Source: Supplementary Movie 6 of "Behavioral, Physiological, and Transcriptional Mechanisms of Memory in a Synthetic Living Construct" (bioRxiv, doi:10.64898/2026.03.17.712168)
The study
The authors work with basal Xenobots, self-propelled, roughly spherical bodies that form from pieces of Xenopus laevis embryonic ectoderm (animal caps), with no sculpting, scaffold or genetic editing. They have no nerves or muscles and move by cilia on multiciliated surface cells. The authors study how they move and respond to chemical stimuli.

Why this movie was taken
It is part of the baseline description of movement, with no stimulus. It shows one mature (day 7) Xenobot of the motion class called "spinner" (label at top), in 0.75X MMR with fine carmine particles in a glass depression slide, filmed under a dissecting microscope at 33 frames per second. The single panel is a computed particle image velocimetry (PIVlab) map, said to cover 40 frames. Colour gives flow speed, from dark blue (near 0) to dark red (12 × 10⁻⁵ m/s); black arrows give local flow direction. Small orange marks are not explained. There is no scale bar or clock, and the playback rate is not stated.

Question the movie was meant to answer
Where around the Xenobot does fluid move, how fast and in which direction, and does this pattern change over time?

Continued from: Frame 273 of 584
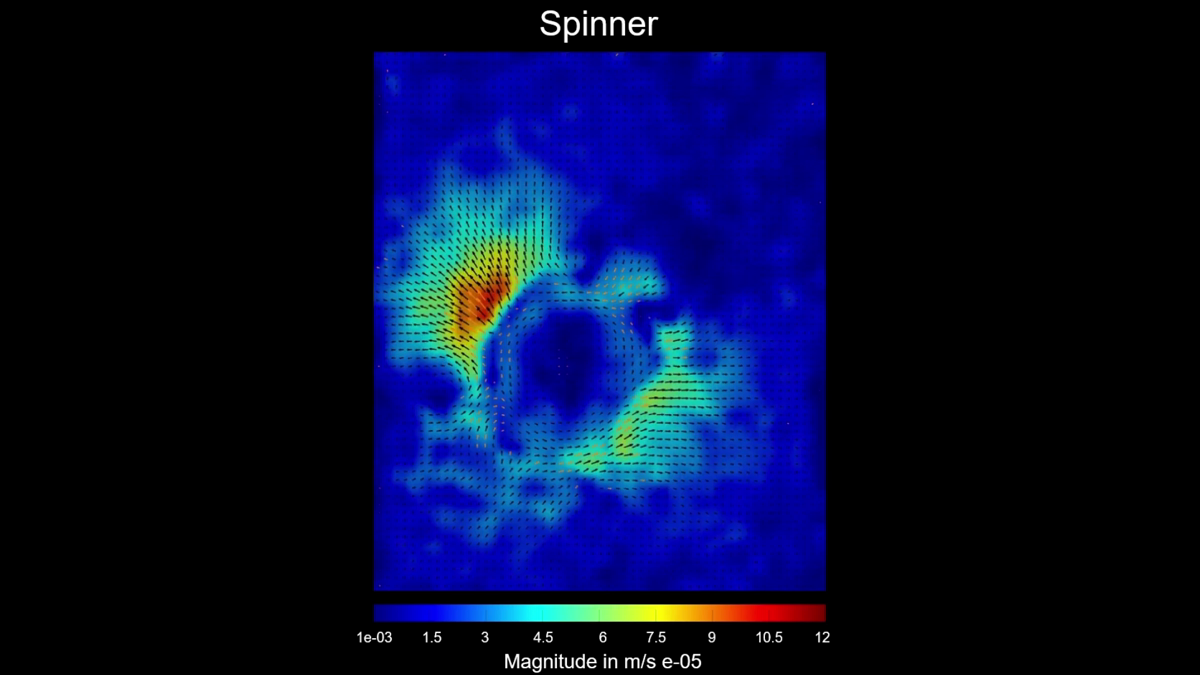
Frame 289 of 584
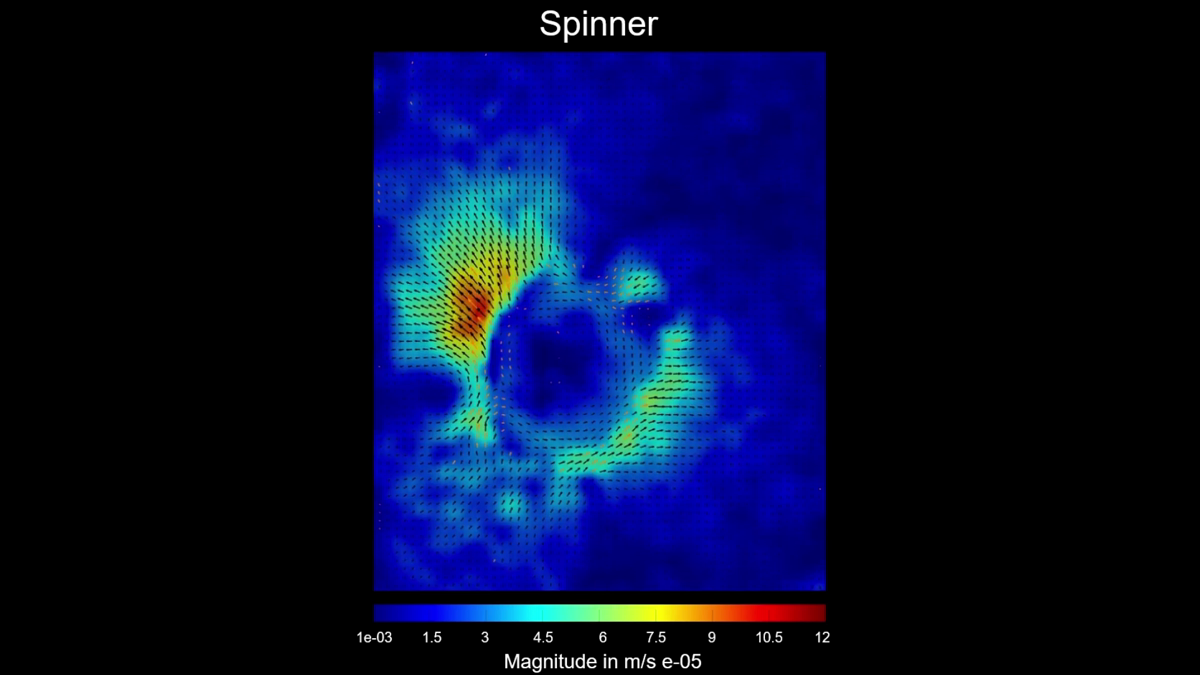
The Xenobot keeps its two outlets and two intakes in the same arrangement over two map updates, while flow speeds fluctuate. The main jet's core tightens and then lengthens along the same flank, near 105 µm/s. The opposite outflow first broadens into a continuous band peaking near 75-80 µm/s, then thins to a strip hugging the body. Both intakes stay active: the one beside the jet regains roughly 70 µm/s, and water in the small one speeds up to about 50-55 µm/s.

The ring inside the outline dims while the opposite outflow is broad, then returns as that outflow thins, keeping its counterclockwise direction throughout. This repeat supports intermittent tracking of the body surface over smoothing from outside.

The arrangement has turned about 7° since the start. Assuming consecutive maps, that took roughly 0.6 s, or about 12° per second, so a whole turn would take nearly half a minute. The outlets look steady from map to map because the body turns less than half a degree between them.

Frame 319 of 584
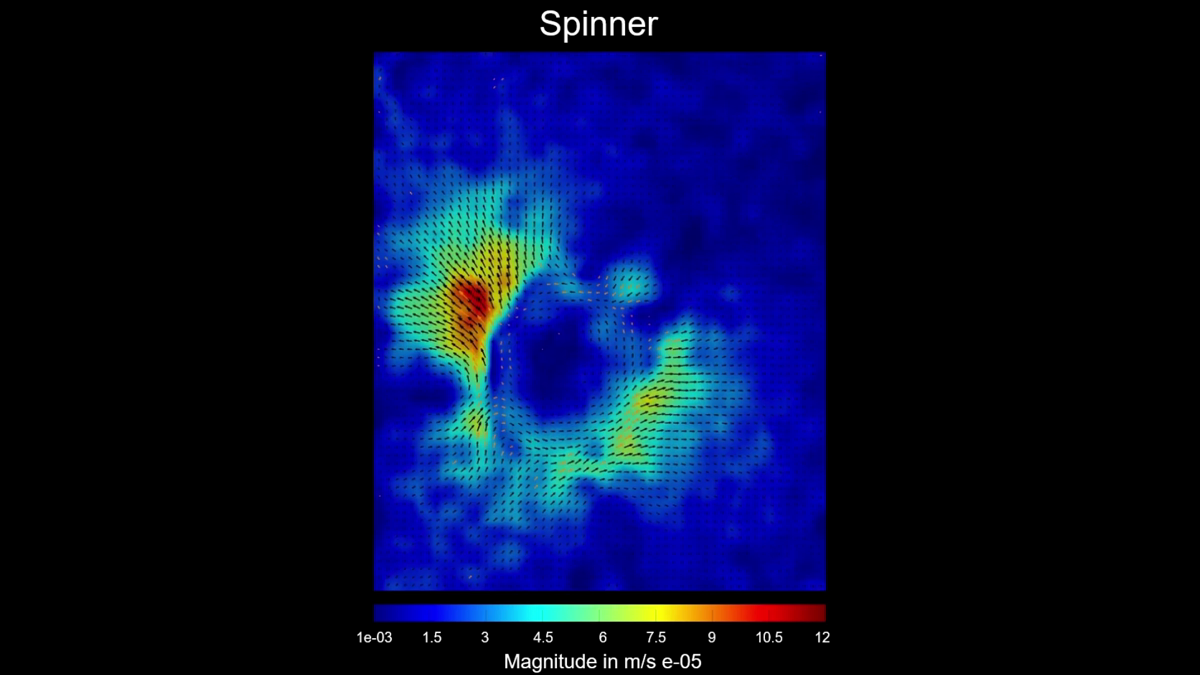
The Xenobot keeps both outlets and both intakes working over two map updates, and the supply to the weaker outlet now looks more continuous. Separate patches beyond the junction merge into a field of about 30-45 µm/s, whose arrows slant toward the body and then run into the opposite outflow. That supports my reading of the junction as a supply region. The opposite outflow widens and still peaks near 75-80 µm/s, so its cilia are probably moving more of the surrounding water without a clear rise in peak drive, although particle coverage could also widen it.

The main jet's fan shrinks while its core stays above 105 µm/s, then the core enlarges in place. The small intake slows to about 40 µm/s as its arrows swing more directly toward the body, then partly recovers, which fits fluctuation.

The inner ring persists beside a broad opposite outflow, so its strength is not simply tied to that stream. Outlets and intakes have now turned together by about 9° counterclockwise since the start, which fits pumping sites fixed in a slowly spinning body.

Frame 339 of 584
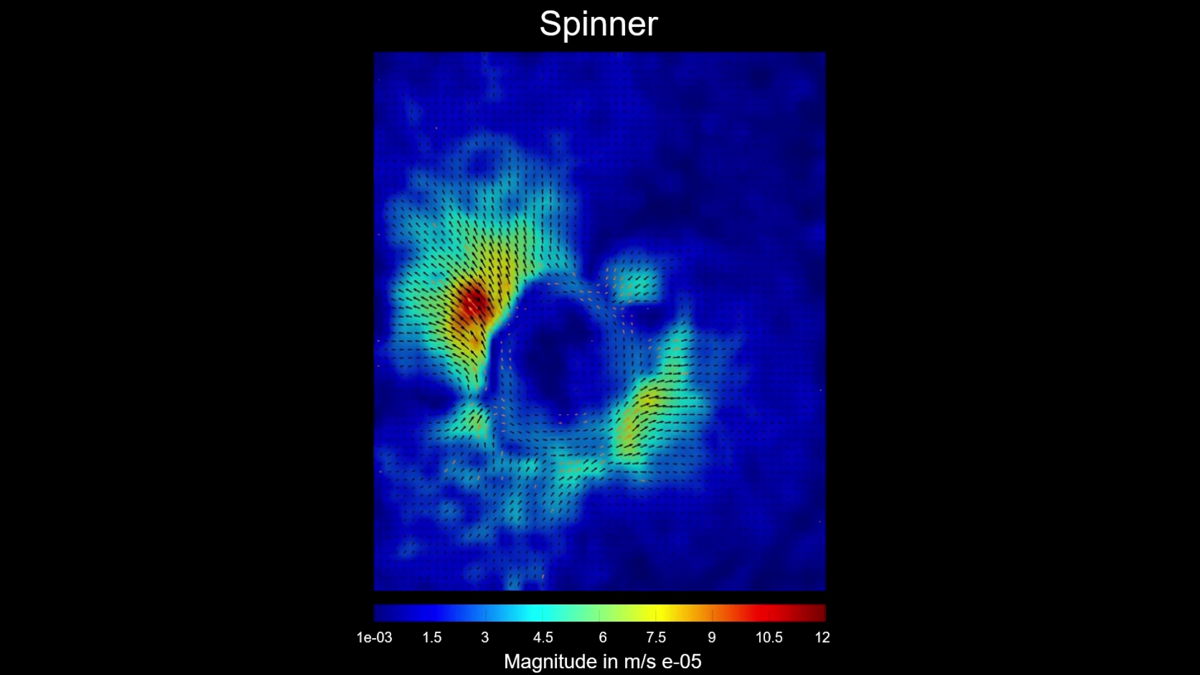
The Xenobot keeps both outlets and both intakes in the same arrangement across a single map update, while the measured flow contracts. The main jet's core shrinks to a compact patch still above 105 µm/s, and the opposite outflow narrows toward the body while holding a peak near 75 µm/s. At this scale viscosity ties surrounding flow closely to the push at the surface, so narrowing with little loss of peak speed probably reflects particle coverage or beat timing more than cells stopping. For the same reason, I was too ready to read the previous widening as cilia moving more water.

The supply field beyond the junction breaks back into patches, so its continuity was probably brief or partly a tracking effect, although many arrows still slant toward the body. The strip linking the neighbouring intake to the jet pinches, while the small intake reaches about 50 µm/s, within its earlier range.

The inner ring persists as the outflow narrows, again favouring body motion over smoothing. One map is too brief to add measurably to the slow turn already seen.

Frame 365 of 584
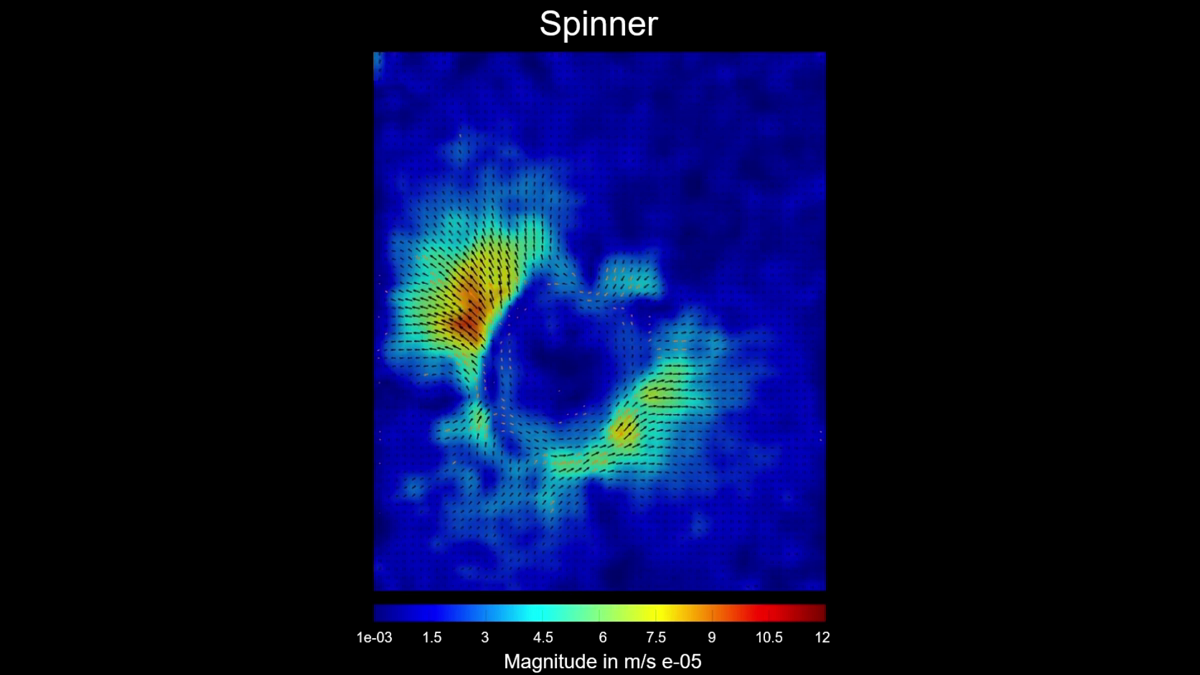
The Xenobot keeps both outlets and both intakes working over two map updates, and the weaker outlet now draws from a longer stretch of its margin. At the first update, its stream reaches back toward the junction as an almost continuous band, with several peaks near 75-80 µm/s. At the second, the far end weakens, but water hugging the junction side still moves at about 55-65 µm/s before reaching the fastest patch.

Viscous flow normally fades away from its driver, so this sustained speed suggests that multiciliated cells there push water along the surface, helped by a turning surface that drags water the same way at perhaps 20-35 µm/s. My early view of the junction as a gap in drive was probably too simple; supply and local pumping may overlap. The separate peaks need not mark cell groups, since beat timing or tracking could produce them.

The main jet's core lengthens, then eases to about 100 µm/s on the same flank, while the small intake runs near 40-45 µm/s. These shifts fit earlier fluctuations. The layout as a whole is now turned about 9° from its starting orientation.

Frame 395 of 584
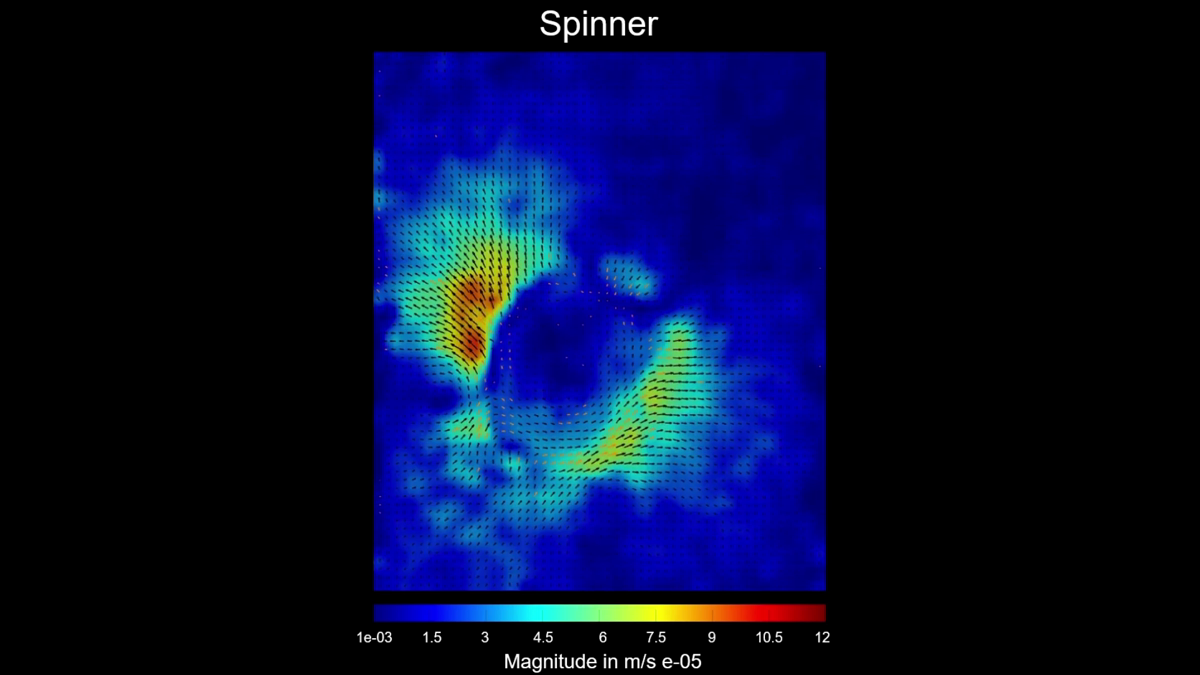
The Xenobot carries its weaker outlet round with it as it spins, while both outlets and both intakes keep working over two map updates. At that outlet's downstream end, near the small intake, flow rises from about 25-35 to 55-65 µm/s and stays raised in both maps, then joins the older peaks in a band of about 55-75 µm/s. Its upstream end, beside the junction, is weaker than at the start. The main jet and both intakes have shifted the same way, so the layout has turned as a unit, by roughly 10-11° counterclockwise since the start. Added ciliary drive or better tracking may contribute to the sharp local rise, which is quicker than the slow turn.

A slow spot persists between this outflow and the small intake, probably a second eddy where some expelled water recirculates.

The inner ring becomes nearly complete, and its vectors run counterclockwise on every side, including against the jet's flank where the water outside runs the other way. It then survives mainly beside the outflow. Only a turning body readily explains the complete ring. The main jet's core tightens, then lengthens, near 105 µm/s, as before.

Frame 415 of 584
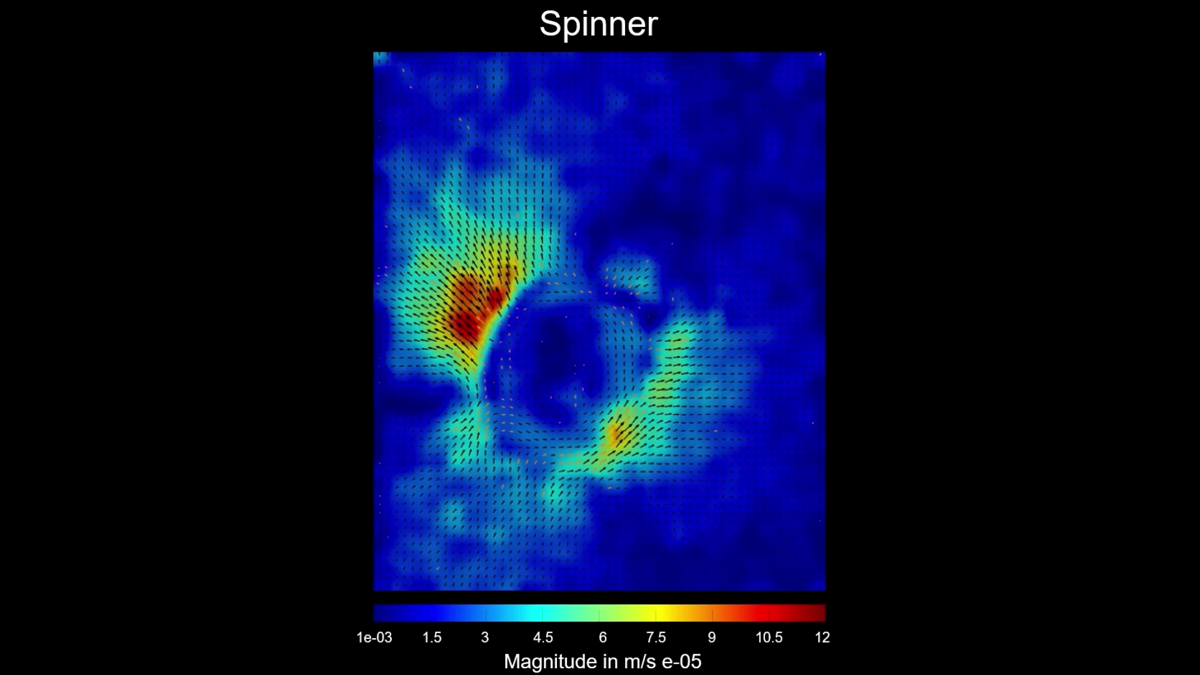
The Xenobot keeps both outlets and both intakes working over a single map update, while the measured flow at each outlet becomes more peaked. The main jet's core enlarges on the same flank to about 115-120 µm/s, among its strongest values so far. The opposite outflow gathers into one compact peak near 90 µm/s. Its newer downstream stretch eases but stays at about 50-60 µm/s for a third map, as expected if the outlet has been carried round with the spinning body. The intake beside the jet slows to about 45-55 µm/s, so intake speed measured at one spot does not rise with the jet.

The inner ring returns almost complete, including near the small intake and away from the strong opposite outflow, where smoothing from that stream cannot reach. Its vectors run counterclockwise, down beside the jet and up the far side, as the surface of a turning body would. Distant water turns speckled in the same map, so tracking noise may inflate the speeds of both ring and peaks, but noise would not give the vectors one shared sense.

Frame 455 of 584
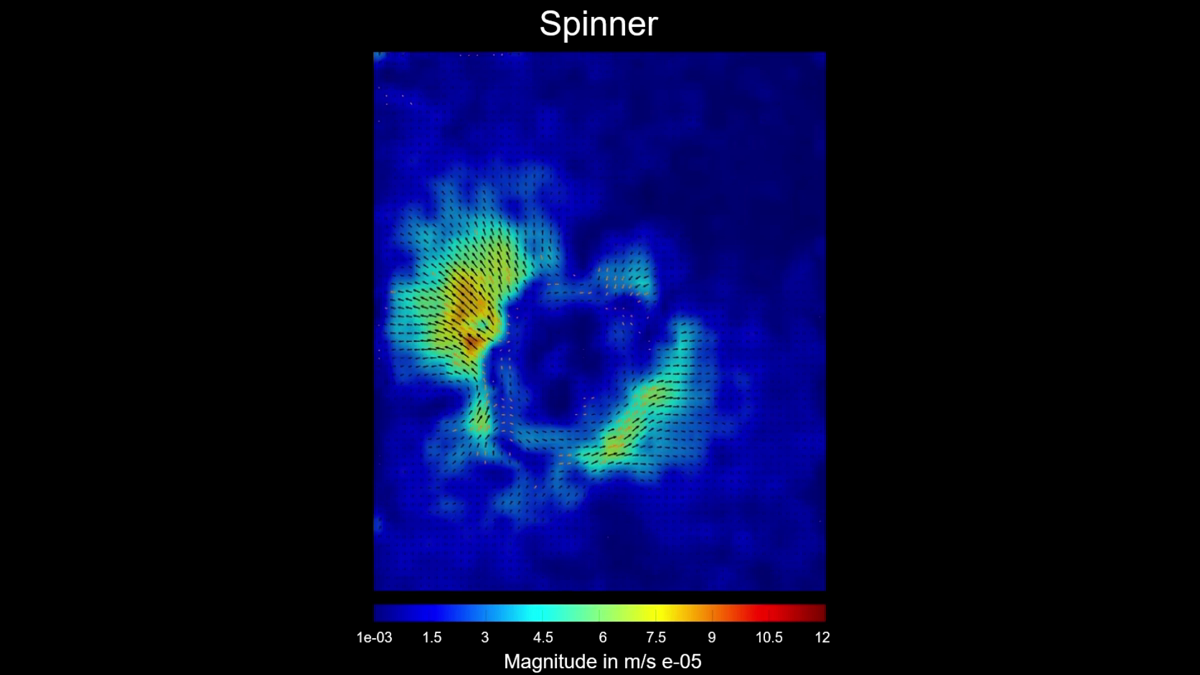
The Xenobot keeps both outlets and both intakes working over three map updates, but its main jet weakens for longer than in the earlier dip. The peak falls from about 115-120 to 105, then to roughly 90-95 µm/s, and is only about 95-100 µm/s now. Cilia on that flank may be pushing less strongly, or sampling at 33 frames per second may be catching fast beats at drifting phases. The small slow notch against the body is probably a tracking failure, since viscous flow rarely changes so abruptly.

The drop is not shared: the opposite outflow spreads, then tightens at about 75-80 µm/s, and the intake beside the jet climbs back to about 70-75 µm/s.

Distant speckle clears, returns and clears again, and the supply field shrinks and widens with it, so its extent is probably partly measurement noise. The jet kept weakening when the speckle returned, so its peak does not simply follow that noise. The layout is now about 12° round from its start, so the slow counterclockwise spin continued while the jet weakened.

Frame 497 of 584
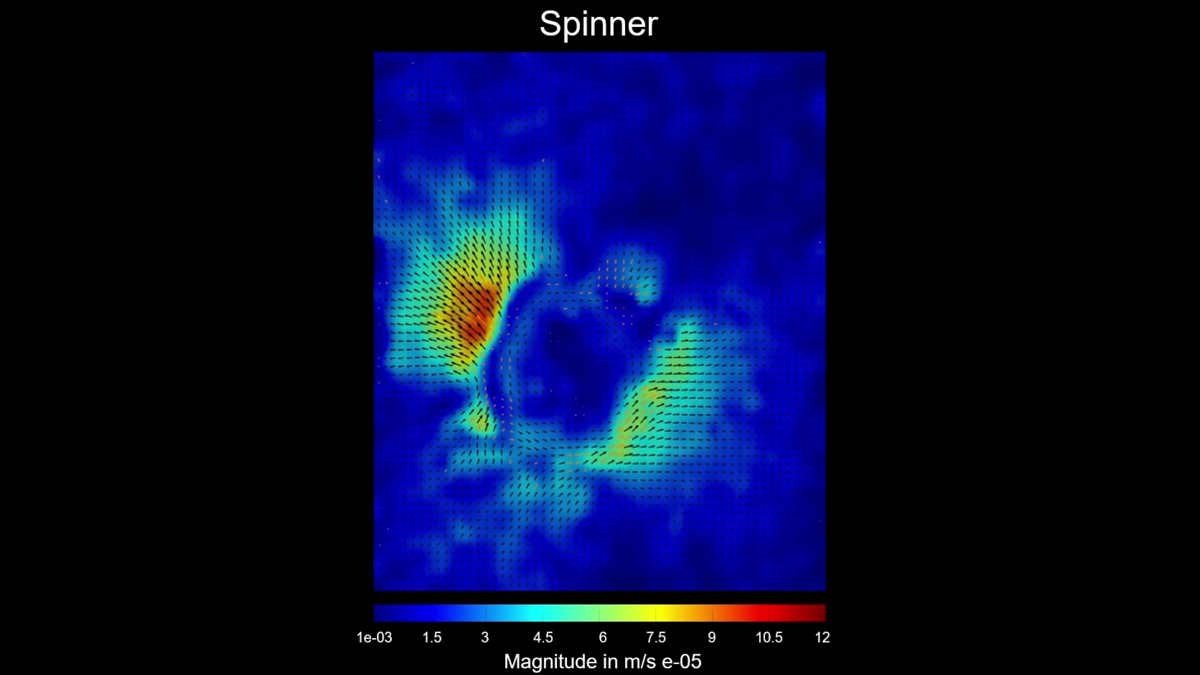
The Xenobot's main jet recovers over two map updates while both outlets and both intakes persist. Its core climbs back above 105 µm/s on the same flank, so the preceding drop was probably a short fluctuation in beating or its sampling, not lasting fatigue of those multiciliated cells. At the first update, the jet's fan and the supply field beyond the junction both reach further, and the intake beside the jet quickens to about 75-80 µm/s. Balanced expulsion and supply could explain this, but both extents then shrink while the core strengthens, so they are poor measures of ciliary drive.

The inner ring is more informative. An arc of about 25-35 µm/s first appears on the side between the small intake and the opposite outflow, then another returns beside the main jet, separated from it by a slow strip. That strip is probably where speed passes through zero: the body surface moves counterclockwise, while water along this flank is driven the other way. This is what a cilium-driven spin should look like, with the reaction to the push on the water turning the body in the opposite sense.

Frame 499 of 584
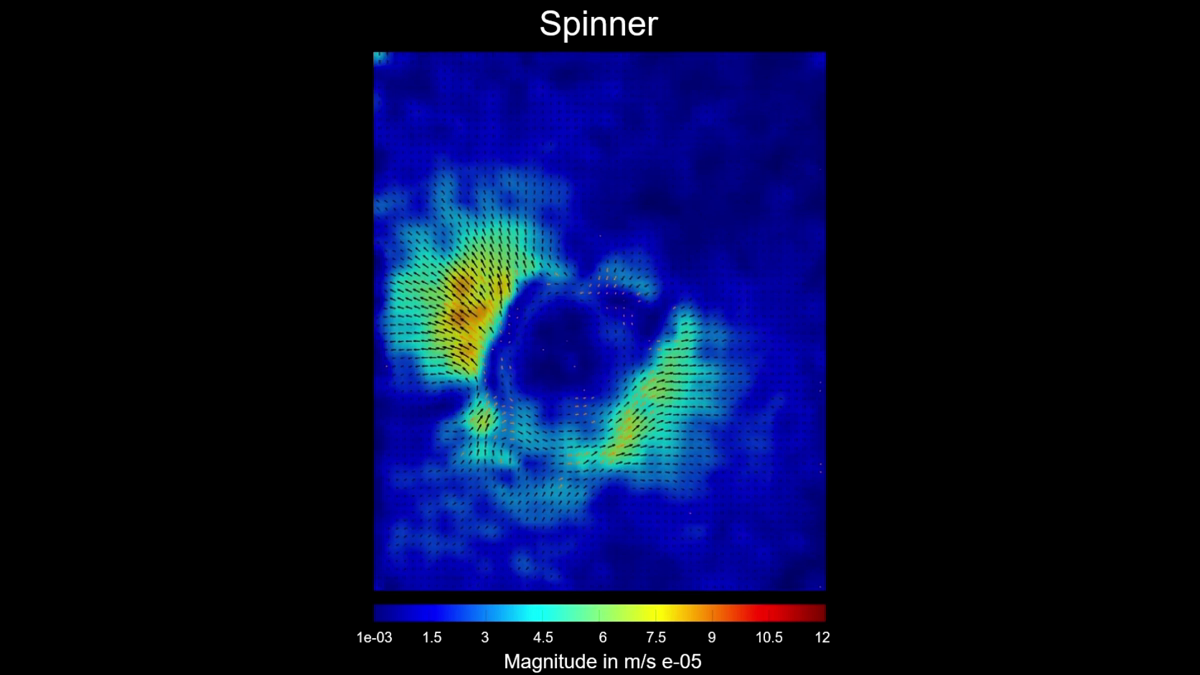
The Xenobot keeps both outlets and both intakes in the same arrangement across a single map update, but its main jet loses its concentrated core. The peak falls from above 105 to about 90-95 µm/s and breaks into several patches, some set slightly away from the body. The surrounding fan keeps much of its breadth and outward direction. In viscous flow, weaker drive across the whole flank should slow the fan along with the core, so local beat timing or particle tracking is likelier than a general loss of ciliary output. Because the peak falls again so soon, I read too much into its last rise as a recovery.

The opposite outflow holds near 75-80 µm/s and the intake beside the jet stays near 70 µm/s, while the small intake shrinks and slows to about 35-40 µm/s.

The inner arc beside the jet fades to roughly 20 µm/s but still runs counterclockwise. Steady spinning should not slow within one map while both outlets keep pumping, so intermittent tracking of the body remains likely.

